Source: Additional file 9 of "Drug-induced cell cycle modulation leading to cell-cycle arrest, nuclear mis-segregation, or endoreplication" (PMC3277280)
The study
The authors make a new version of a fluorescent cell-cycle indicator, Fucci2, put it stably into cultured cell lines, and use population measurements and time-lapse imaging to examine how anticancer drugs affect the cell cycle of individual cells.

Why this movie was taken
It follows one cell at close range during drug treatment. The cells are NMuMG (normal mouse mammary gland epithelial cells) expressing Fucci2, in 3 µM etoposide, an inhibitor of DNA topoisomerase II. Both markers are nuclear: mVenus-hGem(1/110), yellowish green, marks S/G2/M; mCherry-hCdt1(30/120), red (may look magenta here), marks G1; both together mark the G1/S transition. Grey is the transmitted-light (DIC) image. Single panel, LCV100 microscope, 40x objective, one image every 22.5 min, about 50 h in total (135 frames). No clock or scale bar is seen in the first and last frames; the exact time of drug addition relative to the first frame is not stated.

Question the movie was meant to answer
How do the Fucci2 colours, the nucleus and the shape of a single cell behave over time in 3 µM etoposide?

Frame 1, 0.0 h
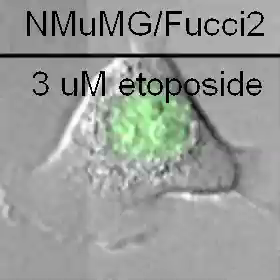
This NMuMG mammary epithelial cell reports its cell-cycle position through two opposing protein-degradation systems. The SCF-Skp2 ubiquitin ligase destroys the mCherry-hCdt1 probe during S and G2, while APC/C destroys the mVenus-hGem probe from late mitosis through G1. In a normal cycle, therefore, mVenus-hGem builds up from S phase, is lost as the cell divides, and gives way to mCherry-hCdt1 in the daughters.

Etoposide traps topoisomerase II on DNA it has cut, leaving double-strand breaks and hindering the untangling of sister chromatids. In other cells this damage activates ATM/ATR and Chk1/Chk2 signalling, which restrains Cdk1 and holds the cell in G2. The movie asks whether this cell stops, divides, dies, or leaves G2 without dividing.

For now the cell is in S or G2, and probably early in S: mVenus-hGem fills one nucleus but is still weak, and a faint trace of mCherry-hCdt1 may be mixed with it, as expected soon after the G1/S crossing. Mitosis is unlikely, because the reporter is confined to a compact nucleus and the cell is flat and spread, with organelles crowded around the nucleus and a thin, ruffled lamella reaching outward. The markers cannot fix the exact stage, and because the time of drug addition is unknown, a checkpoint arrest cannot yet be told from normal progression.

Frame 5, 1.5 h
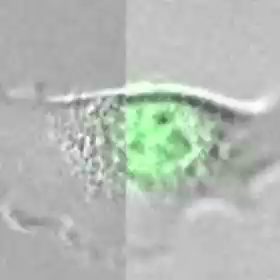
The cell stays in S or G2 and keeps remodelling its cortex. mVenus-hGem persists in one nucleus, and the faint trace of mCherry-hCdt1 at the start is gone by 0.4 h, as expected if SCF-Skp2 is clearing the last of the probe early in S phase. Dark patches within the reporter, probably nucleoli, and the flat cell body argue against mitotic entry. The abrupt brightening and haze around the nucleus at 1.5 h cannot be read as geminin accumulating or leaking out, because an image seam cuts through the cell and the background brightens with it.

The cytoskeleton is more active: the triangular cell has drawn its margin beside the nucleus into a long, smooth arc, while thin lamella persists on the opposite side. Small protrusions on that margin appeared briefly, then were lost. Actomyosin tension probably smooths this edge, perhaps as the cell's rear while it turns and crawls. This resembles ordinary motility, and nothing yet ties it to etoposide damage.

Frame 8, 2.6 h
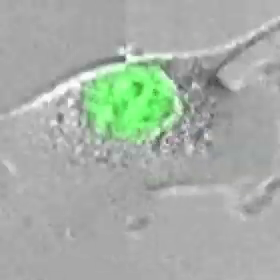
The cell accumulates geminin as it remains in S or G2, while it spreads and polarises. mVenus-hGem in the nucleus nearly doubles between 1.1 and 2.6 h although the nuclear outline does not shrink, so the gain is not simply a thicker or smaller nucleus. APC/C is therefore inactive toward geminin, and continued progress through S phase would explain the rise. The single, sharply bounded nucleus and its dark nucleolus-like patches argue that the envelope is intact. The earlier perinuclear haze has cleared, which supports an optical cause. Faint mCherry-like specks lie among the organelles, outside the nucleus, so they do not indicate G1 entry; they may be autofluorescence or probe in lysosomes.

Lamella has spread mainly on the side opposite the smooth edge, ruffling and filling much of the concave margin, probably through Rac- and Arp2/3-driven actin assembly. With the nucleus close against the taut edge, this fits a contractile rear and a protruding front. Net travel is uncertain because nearby debris shifts with the cell. Such spreading argues against mitotic rounding, but is not specific to etoposide.

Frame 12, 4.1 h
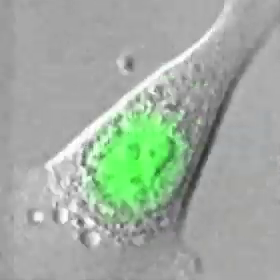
The cell repolarises while staying in S or G2. Until 3.4 h it keeps its broad lamella, but within one 22.5-min interval it withdraws much of that sheet, draws in a second taut side, and throws out a ruffled fan at one end. By 4.1 h its body is wedge-shaped, with a long arm at the other end. Front-rear polarity has probably switched, with Rac-driven actin assembly moving to the new fan and actomyosin tightening both flanks. My earlier reading of the smooth edge as the rear now looks wrong: it is a side.

One round, refractile body lies in the fan at 3.7 h and several sit beside the organelles at 4.1 h. They are probably macropinosomes formed by ruffling, though blebs or adherent debris are possible.

The nucleus elongates toward the new axis, probably under cytoskeletal force. mVenus-hGem persists around nucleolus-like gaps, arguing against mitosis; its surrounding haze may be blur from the thicker cell body.

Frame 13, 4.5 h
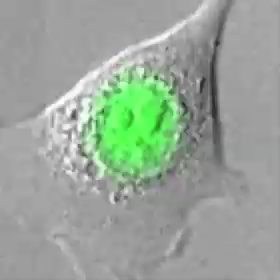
The cell consolidates its new polarity while staying in S or G2. In one 22.5-min interval, the fan widens into a broad, organelle-free lamella with curved ruffles and folds, while organelles remain packed around the nucleus. Rac- and Arp2/3-driven actin assembly is probably sustaining this front. The two flanks now bow inward between the lamella and the opposite arm, as expected of contractile edges spanning adhesions. This supports the switch in polarity inferred at 4.1 h.

The round, refractile bodies near the fan are gone. Such rapid loss fits macropinosomes shrinking or blebs retracting, but adherent debris could also have washed away.

The nucleus is rounder again, so its elongation was probably a reversible response to cytoskeletal force. mVenus-hGem persists around the same nucleolus-like gaps, without nuclear mCherry-hCdt1. A dark groove along one side also persists and may be a nuclear-envelope fold. It may reflect mechanical strain, but is not evidence of etoposide damage.

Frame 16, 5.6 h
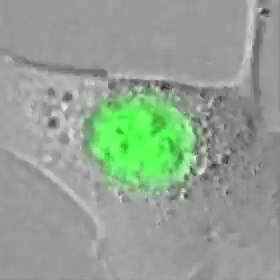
The cell loses its simple front-rear polarity and spreads in several directions while staying in S or G2. By 4.9 h it pushes out a second point beside the fan. By 5.2 h a broad arm grows from the opposite flank, and by 5.6 h that arm is wide and the old arm is a thin strand. Taut, concave edges now span these extensions, as expected of contractile actin cables between adhesions. The polarity I called consolidated at 4.5 h was therefore short-lived; Rac-driven protrusion probably now competes at several sites.

Organelles spread into the new arm, where rounded, vacuole-like bodies appear; these may be macropinosomes or enlarged endosomes.

The nucleus broadens along the new arm's axis and its outlined area grows. Its side groove fades, as if flattening smoothed a fold, though an image seam and focus changes limit this reading. Added DNA or damage-related swelling could also contribute. mVenus-hGem remains nuclear without clear mCherry-hCdt1, so the cell shows no sign of mitosis or G1 entry.

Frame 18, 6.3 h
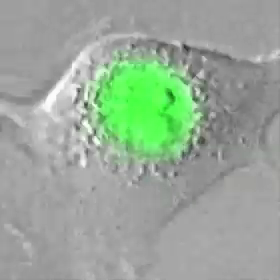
The cell turns again, still in S or G2, trading arms for one broad lamella. By 6.0 h the thin old arm is gone, leaving a smooth edge, and ruffles appear beyond the concave margin beneath the broad arm. By 6.3 h thin lamella has filled that space, while the cell has drawn much of the broad arm back to a thick, steep edge and pulled in its margin on the other side. Actomyosin is probably retracting weakly attached arms as Rac-driven actin assembly extends the new sheet.

Organelles regroup in a ring around the nucleus, and the vacuole-like bodies disappear within 22.5 min. Such rapid loss favours macropinosomes over stable swelling.

The nucleus becomes slightly rounder, but its outlined area does not fall back as the broad arm retracts. The enlargement seen at 5.6 h was therefore not just a passing stretch, and growth during S phase is possible alongside flattening. The dark groove on one side is sharp again, as an envelope fold that closes or a nucleolar edge turned into view would be. mVenus-hGem stays strong and nuclear without clear mCherry-hCdt1, so neither mitosis nor G1 entry is evident.

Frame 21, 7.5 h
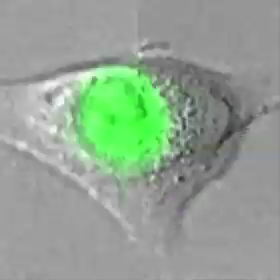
The cell gives up its broad lamella and contracts into a compact three-pointed shape, still in S or G2. At 6.7 h it pulls one flank straight and pushes a small ruffle out on the opposite side. By 7.1 h it has withdrawn most of the large sheet, leaving a narrow arm, and by 7.5 h steep, thick margins run between the points. Actomyosin contraction is probably outpacing Rac-driven protrusion; this is not mitotic rounding, as the points remain extended and the nucleus intact.

The nucleus now sits against one margin, with organelles massed mainly on its other side, perhaps re-establishing a front-rear axis.

Dark linear gaps in mVenus-hGem change position and angle at every interval, so my picture of one side groove opening and closing was too simple. The nucleus may be rotating, carrying nucleoli or folds with it, or refolding under changing force. The reporter stays strong without clear nuclear mCherry-hCdt1, and the added haze probably reflects the thicker cell.

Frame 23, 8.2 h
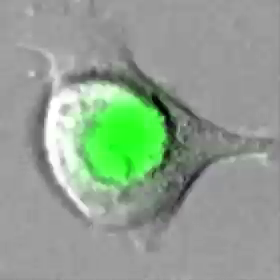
The cell contracts sharply and partly rounds up, with its nucleus still in an S/G2 state. By 7.8 h it has lost its third point and become a two-ended lens. In the next 22.5 min it withdraws one of those ends into a thick, steep, curved margin, while the opposite end stays drawn out as a tapering arm. Actomyosin is probably pulling in one end faster than adhesions can hold it, and the thin strand left at that side may be a retraction fibre. A faint sheet beyond the nucleus suggests protrusion has begun in a new direction.

Rounding before mitosis must now be considered. However, mVenus-hGem stays in one compact nucleus with a dark curved gap, whereas envelope breakdown should release it through the cell. Motile contraction therefore remains likelier, though G2 cells can start rounding before breakdown.

The smaller nuclear outline and stronger reporter fit a nucleus standing taller in a thicker cell. Vacuole-like bodies reappear beside it, again possibly macropinosomes. No clear nuclear mCherry-hCdt1 appears.

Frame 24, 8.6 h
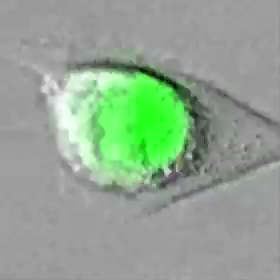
The cell re-polarises into a teardrop, still in S or G2, so the contraction at 8.2 h looks like a step in crawling rather than the start of mitosis. Within 22.5 min the tapering arm opens into a broad, thin, wedge-shaped lamella with scattered granules and straight, probably tensed, flanks. The opposite end stays thick and blunt, its long strand reduced to a short, knobbly tag with faint remnants, as expected of a rear pulling off its adhesions. Actomyosin is probably squeezing that end while Rac-driven actin assembly widens the front. The faint sheet beyond the nucleus, which I took for a new protrusion, has not developed.

mVenus-hGem remains concentrated in one nucleus, and its dark gap keeps roughly the same place and angle, so any nuclear rotation has slowed. The stronger haze on the thick side is probably blur; the abrupt step across the nucleus is an image seam, not reporter loss. Purplish specks lie outside the nucleus, so G1 entry is not indicated.

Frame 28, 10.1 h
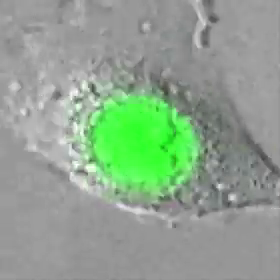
The cell reverses its polarity and re-spreads, still in S or G2. By 9.0 h a thin sheet fans out from the thick, blunt end, and by 9.3 h it extends well beyond the nucleus. My 8.6 h reading of that end as the rear was therefore short-lived: the wedge opposite narrows into a tail-like arm. At 9.7 h ruffled lamella also advances past the formerly taut flank, and by 10.1 h it fills that side, while the sheet on the other flank has been drawn back to a smooth edge. Rac-driven actin assembly is probably shifting around the cortex, with actomyosin retracting the side left behind.

As the cell flattens, organelles spread around the nucleus, whose outline widens, making pre-mitotic rounding still less likely. The dark gap moves to the arm-facing side, where at 9.7 h it meets a notch in the nuclear outline. This favours an envelope fold over a nucleolus there, though rotation versus refolding remains unresolved. mVenus-hGem stays nuclear without clear nuclear mCherry-hCdt1.

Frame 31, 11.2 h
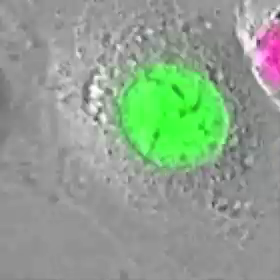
The cell gives up its arm and flattens into a broad, roughly radial sheet while staying in S or G2. By 10.4 h it has pushed a ruffle-edged lamella out past the smooth flank. By 10.8 h the taut margins around the arm are gone, and by 11.2 h sparse organelles surround the nucleus, with only a small refractile cluster left on one side. Rac-driven assembly is probably outpacing contraction around much of the cortex, which makes mitotic rounding very unlikely here.

The nucleus becomes rounder and more sharply bounded but little larger, so it gives no clear sign of swelling. Its gaps rearrange every interval; by 11.2 h there are several, some reaching the rim like folds and others isolated like nucleoli. One rotating fold cannot explain them all.

A neighbour with a strongly mCherry-hCdt1-positive nucleus comes into view, consistent with G1. Because that probe is readily detected there, its absence from our cell's mVenus-hGem-filled nucleus is more convincing. The neighbour's history is unknown, so it says nothing about how etoposide affected it.

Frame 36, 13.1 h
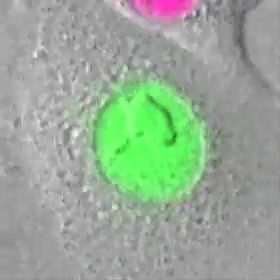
The cell settles into a broad, flat sheet and remains in S or G2. Its refractile cluster disperses by 11.9 h, and fine organelles stay spread around the nucleus, so the repeated repolarising has paused. Adhesion and cortical tension are probably more evenly balanced, although whether etoposide contributes is unknown.

The nuclear interior pauses too. Separate gaps near one side appear as one long, hooked gap at 11.6 h and keep nearly the same shape and angle through 13.1 h, which fits cytoskeletal force driving the earlier movements, though 1.5 h is too short to say they have ended. A bright rim faces the dark hook across an oval body, so the gap is probably the shaded edge of a large nucleolus rather than an envelope fold. The nuclear outline enlarges by about a seventh; flattening is likely, and growth is possible. Strong nuclear mVenus-hGem without mCherry-hCdt1 gives no sign of mitosis or G1 entry.

The mCherry-hCdt1-positive neighbour crawls close beside this nucleus at 12.3–12.7 h, then moves along and away. The cell shows no obvious retraction or turn in response.

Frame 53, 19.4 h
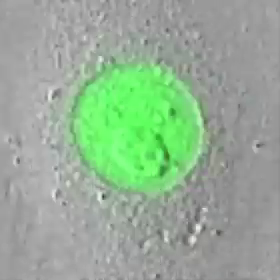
The cell stays flat and fails to divide, and sustained S/G2 now looks like a checkpoint arrest. mVenus-hGem has filled one intact nucleus for more than 19 h, still without clear mCherry-hCdt1. Untreated NMuMG cells from the same study, the few that can be followed closely, round up and divide only about 3–5 h after mVenus-hGem becomes visible. Etoposide damage signalling is therefore probably restraining Cdk1, although slowed S phase remains possible.

The nucleus enlarges gradually, its outlined area growing by roughly a quarter while it becomes rounder. Unlike the earlier swings, this change largely persists. The cell was already broadly spread, so growth without division is the likelier cause, though further flattening could contribute.

The nucleus also spins. The hooked gap is the shaded edge of a large, oval, pitted nucleolus, seen whole at about 14 h and again near 19 h, and it circles the nucleus together with a smaller companion, always in the same direction, through about 1.4 turns in 6 h. Because both bodies keep their spacing, the whole nucleus is turning rather than its envelope refolding. In other isolated, circularly spread epithelial cells, concentric actomyosin turns the nucleus at a similar speed (PMC12387757), and a similar drive is plausible here.

Smooth round bodies appear among the organelles from 16.8 h, then give way to smaller refractile ones; these may be macropinosomes or enlarged endosomes. The neighbour has left.

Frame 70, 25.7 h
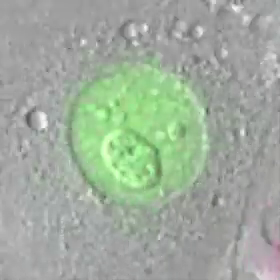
The cell appears to be leaving G2 without dividing. mVenus-hGem stays high until about 22.4 h, then falls slowly and, from about 24.6 h, steeply through 25.7 h, while the nucleus remains single, round and sharply outlined and the cell stays flat. Mitotic geminin loss would come with rounding and envelope breakdown, as in untreated cells of this study, and neither is seen. In other damaged cells, p21 inhibits Cdk2 in G2 and APC/C-Cdh1 then destroys cyclins A and B, so that mitosis is skipped (PMC12316910); the same Cdh1 activity would destroy geminin, and that is probably happening here. A sharp nucleus argues against defocus, and the late, accelerating loss against simple bleaching. A faint trace of nuclear mCherry-hCdt1 emerges by 25.4–25.7 h, before mVenus-hGem is gone, so the G1 probe is probably starting to escape SCF-Skp2.

The dimmer reporter shows the large oval nucleolus and its internal pits more clearly. It and its smaller companion make about one further turn, in the same direction as before, with a pause around 21 h, and then come almost to rest after about 25 h, as geminin falls. The nucleus is probably turned by actomyosin flow or microtubule motors. Its outlined area grows by about a seventh.

Round vesicles, perhaps macropinosomes or enlarged endosomes, gather in an arc beyond the nucleus.

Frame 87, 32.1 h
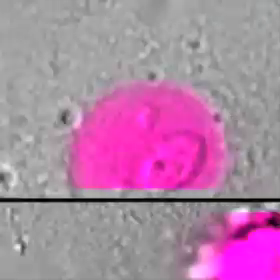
The cell completes its switch from G2 to a G1-like state without dividing, supporting the mitotic skip proposed at 25.7 h. By 26.9 h mVenus-hGem is nearly gone and mCherry-hCdt1 is faint. mCherry-hCdt1 is strong by 28.0 h and brightens further through 32.1 h. The brief, weak overlap therefore marks a G2-to-G1-like crossing, not G1/S. In other cells APC/C-Cdh1 also destroys Skp2, and p21 inhibits Cdk; both would spare the Cdt1 probe, so one programme probably drives both changes.

Throughout, the cell stays flat, the nucleus single, and the pitted nucleolus intact, arguing against division between images. Its genome is therefore probably still replicated, though DNA content is not measured. The straight cuts across the reporter are image seams.

The nucleus widens by about a tenth, consistent with growth uncoupled from division. Both nucleoli turn together by roughly 50° by about 28 h, in the opposite direction to the earlier rotation, then move only slowly. A neighbour with intense mCherry-hCdt1 and a thick, refractile edge may be rounding up or dying.

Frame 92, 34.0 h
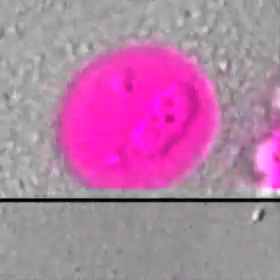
The cell stays in its G1-like, probably replicated state, and mCherry-hCdt1 becomes slightly stronger and more even across the single nucleus, with no returning mVenus-hGem. SCF-Skp2 evidently remains ineffective against the Cdt1 probe, so the cell shows no sign of re-entering S phase. Sustained p21 is a likely brake, but two hours cannot show whether the exit is permanent.

The nucleus widens by perhaps a twentieth, too little to separate growth from flattening. The pitted nucleolus and its smaller companion turn slightly together, so rotation had slowed rather than stopped. A third, small nucleolus-like spot becomes clearer as the nucleus shifts out from the image seam.

The intensely mCherry-positive neighbour reaches this nucleus by 32.8 h and moves away from 33.6 h, probably passing over the flat cell's sheet. Its thick, lobed edge and mottled interior fit blebbing or dying, but its travel could be crawling or drift. Our cell's nucleus is not lastingly indented, and its reporter state does not change.

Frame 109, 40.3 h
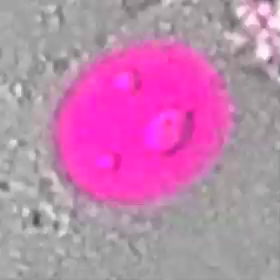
The cell holds an undivided, G1-like state until about 38 h, and its mCherry-hCdt1 then starts to fade. The probe is strongest at about 36–38 h, then pales at every interval from about 38.4 h to 40.3 h, still without returning mVenus-hGem. The nucleus grows too little over those two hours for dilution to explain it. Loss of focus is unlikely, because the outline and nucleoli stay sharp. SCF-Skp2 may be starting to destroy the probe again as a p21-type brake weakens, but without mVenus-hGem this is not yet S-phase re-entry.

The main nucleolus compacts over the same period. It shortens gradually, fastest after 38.1 h, from a long, pitted oval to a smaller, rounder body with fewer visible pits. Its two companions look rounder and more distinct. Reduced ribosomal RNA synthesis, which double-strand breaks can cause through ATM in other cells (PMC6068430), is a possible reason, though tilt could contribute. The three keep nearly the same arrangement, so nuclear rotation has largely stopped. The nucleus widens by roughly a tenth, through growth or flattening.

The neighbour, if it is the same body after leaving view, is now a cluster of refractile, weakly mCherry-positive bodies, favouring death over mitotic rounding.

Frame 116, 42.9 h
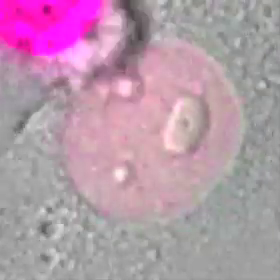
The cell appears to leave its G1-like state and re-enter S phase without having divided. The fading of mCherry-hCdt1 that began at about 38.4 h speeds up, and by 42.9 h only a pale trace is left, while the nucleus stays single and sharply outlined. A neighbour's nucleus remains intensely mCherry-positive, arguing against an optical or illumination effect. SCF-Skp2 is probably destroying the Cdt1 probe as Cdk2 activity rises. A faint second signal by 42.9 h may be returning mVenus-hGem, as APC/C-Cdh1 switches off; a clear rise is needed to confirm a second round of replication. The exit from the cycle was therefore probably not permanent. In other cells damaged in G2, some likewise leave a polyploid resting state for a second S phase after very variable delays (PMC12871375).

The main nucleolus lengthens again and tilts, with one pit retained, so its compaction was not lasting and is weak evidence of reduced ribosomal RNA synthesis.

The refractile cluster moves along the nucleus's edge and now borders a smooth, intensely mCherry-positive nucleus. If they belong to one cell, my diagnosis of death was premature.

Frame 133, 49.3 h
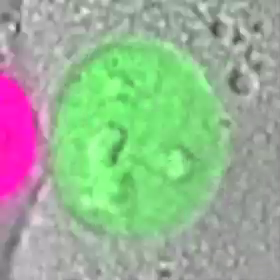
The cell commits to a second S/G2 period without an intervening division, which strongly supports the S-phase re-entry suspected at 42.9 h. mVenus-hGem is unmistakable by 44.0 h and climbs through 49.3 h, while nuclear mCherry-hCdt1 is lost, so APC/C-Cdh1 has evidently switched off as SCF-Skp2 removes the Cdt1 probe. The nucleus stays single and sharply outlined. Skipping mitosis and then replicating again is endoreplication, probably toward 8N, though DNA content is unmeasured. The G2 exit therefore probably reset the cell for replication rather than retiring it.

The main nucleolus swells and becomes lobed from 44.0 h, and its companions enlarge, perhaps reflecting renewed ribosomal RNA synthesis and growth. Between 47.0 and 48.1 h all three nucleoli swing round together by about 140°, in the direction of the rotation before the mitotic skip, so nuclear rotation has resumed in this second S/G2 period. The nuclear outline enlarges by roughly a seventh.

The refractile cluster shifts away from the neighbour's mCherry-hCdt1-positive nucleus and leaves view, so it was probably separate, and death of that body remains plausible.

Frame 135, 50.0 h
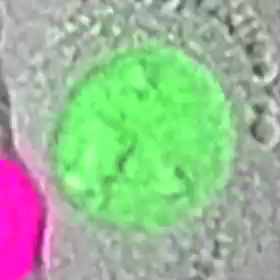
The cell ends the movie still in its second S/G2 period, with no sign of mitosis. mVenus-hGem stays high and brightens slightly in one intact nucleus without clear mCherry-hCdt1, so APC/C-Cdh1 remains off. Over about 50 h the cell has gone from S/G2 to a G1-like state and back to S/G2 with no visible division. This fits etoposide damage triggering a mitotic skip followed by endoreplication, but whether it will now arrest, skip again or divide is unknown.

The nucleus becomes rounder, and its three nucleoli keep their arrangement while turning together, mostly after 49.6 h. This supports the resumed rotation suspected at 49.3 h. The round vesicles beside the nucleus shift in the same sense, so cytoplasmic flow may be carrying both.

The neighbour's mCherry-hCdt1-positive nucleus slides along the shared border. Our cell's margin briefly forms a curved ridge there, then lies smoothly against the neighbour, probably through local actin remodelling.

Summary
Fucci2 reads two ubiquitin ligases: SCF-Skp2 removes mCherry-hCdt1 in S/G2, and APC/C removes mVenus-hGem from late mitosis through G1. This cell began in S/G2, probably early S, since mVenus-hGem was weak, a trace of mCherry-hCdt1 was gone by 0.4 h, and mVenus-hGem built up over the next 8 h. Until about 10 h it crawled and repeatedly repolarised, then by 11–13 h settled into a broad, flat sheet. mVenus-hGem stayed high until about 22.4 h; untreated NMuMG cells followed in the companion movie divide within about 3–5 h of its appearance, so this fits a damage checkpoint set off by etoposide-trapped topoisomerase II. mVenus-hGem then fell until it was nearly gone by 26.9 h, and mCherry-hCdt1 was strong by 28.0 h. The nucleus stayed single and the cell flat, so it probably skipped mitosis; in other damaged cells, p21 and early APC/C-Cdh1 activation do this (PMC12316910). mCherry-hCdt1 began to fade at about 38.4 h and was nearly gone by 42.9 h; mVenus-hGem was unmistakable by 44.0 h and high to 50.0 h. The cell therefore probably began another round of replication without dividing. Its nucleus enlarged greatly overall.

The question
The movie answers this clearly for the reporters, nucleus and shape of this one cell, but only partly for mechanism. The nucleus goes from mVenus-hGem (0.0–25.7 h, falling from 22.4 h) to mCherry-hCdt1 (26.9–42.9 h, fading from 38.4 h) and back to mVenus-hGem (44.0–50.0 h). It remains single and sharply outlined, and the frames at 5.6, 32.1 and 50.0 h show it widening. The cell changes from a motile, angular form (0.0–10.1 h) to a flat sheet, with no mitotic rounding or division seen. A division missed between images is unlikely, since the nucleolus persisted across the switch, whereas untreated cells imaged at nearly the same interval visibly round up and split. DNA content, damage and p21 were not measured, and the time of drug addition is unknown.

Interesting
1. The G1-like state was temporary: about 11 h separated the appearance of mCherry-hCdt1 from the start of its fading, and about 17 h passed before mVenus-hGem returned. The arrest signal may have weakened, allowing endoreplication rather than senescence. This is not every cell's fate: in the companion 10 µM movie nearly all nuclei end with mCherry-hCdt1 alone, while one featured 1 µM cell alternates repeatedly. I am confident of the reporter sequence, less so of replication. EdU pulses, DNA quantification and a live p21 or CDK2 reporter would test this.

2. The nucleus grew without division, its outlined area increasing about 3.6-fold between 5.6 and 50.0 h, with no sign of a change in magnification. About 2.6-fold of this came after 13.1 h, when the cell was already flat, so growth probably continued while mitosis was blocked, though further flattening cannot be excluded. Confocal volume measurements alongside DNA content would separate these, and mTOR inhibition would test dependence on growth.

3. The nucleoli turned together, so the nucleus rotated: about 2.4 turns in one direction between 13 and 25 h, roughly 70° per hour. It stopped as mVenus-hGem fell, turned back by about 50° by about 28 h, moved little in the G1-like state, and turned about 140° in the original direction at 47.0–48.1 h. Concentric actomyosin rotates nuclei at similar speed in other isolated epithelial cells (PMC12387757). I am sure of the rotation, but its link to S/G2 rests on one cell. Tracking nucleoli in many treated and untreated cells, with actomyosin or dynein inhibition, would test it.

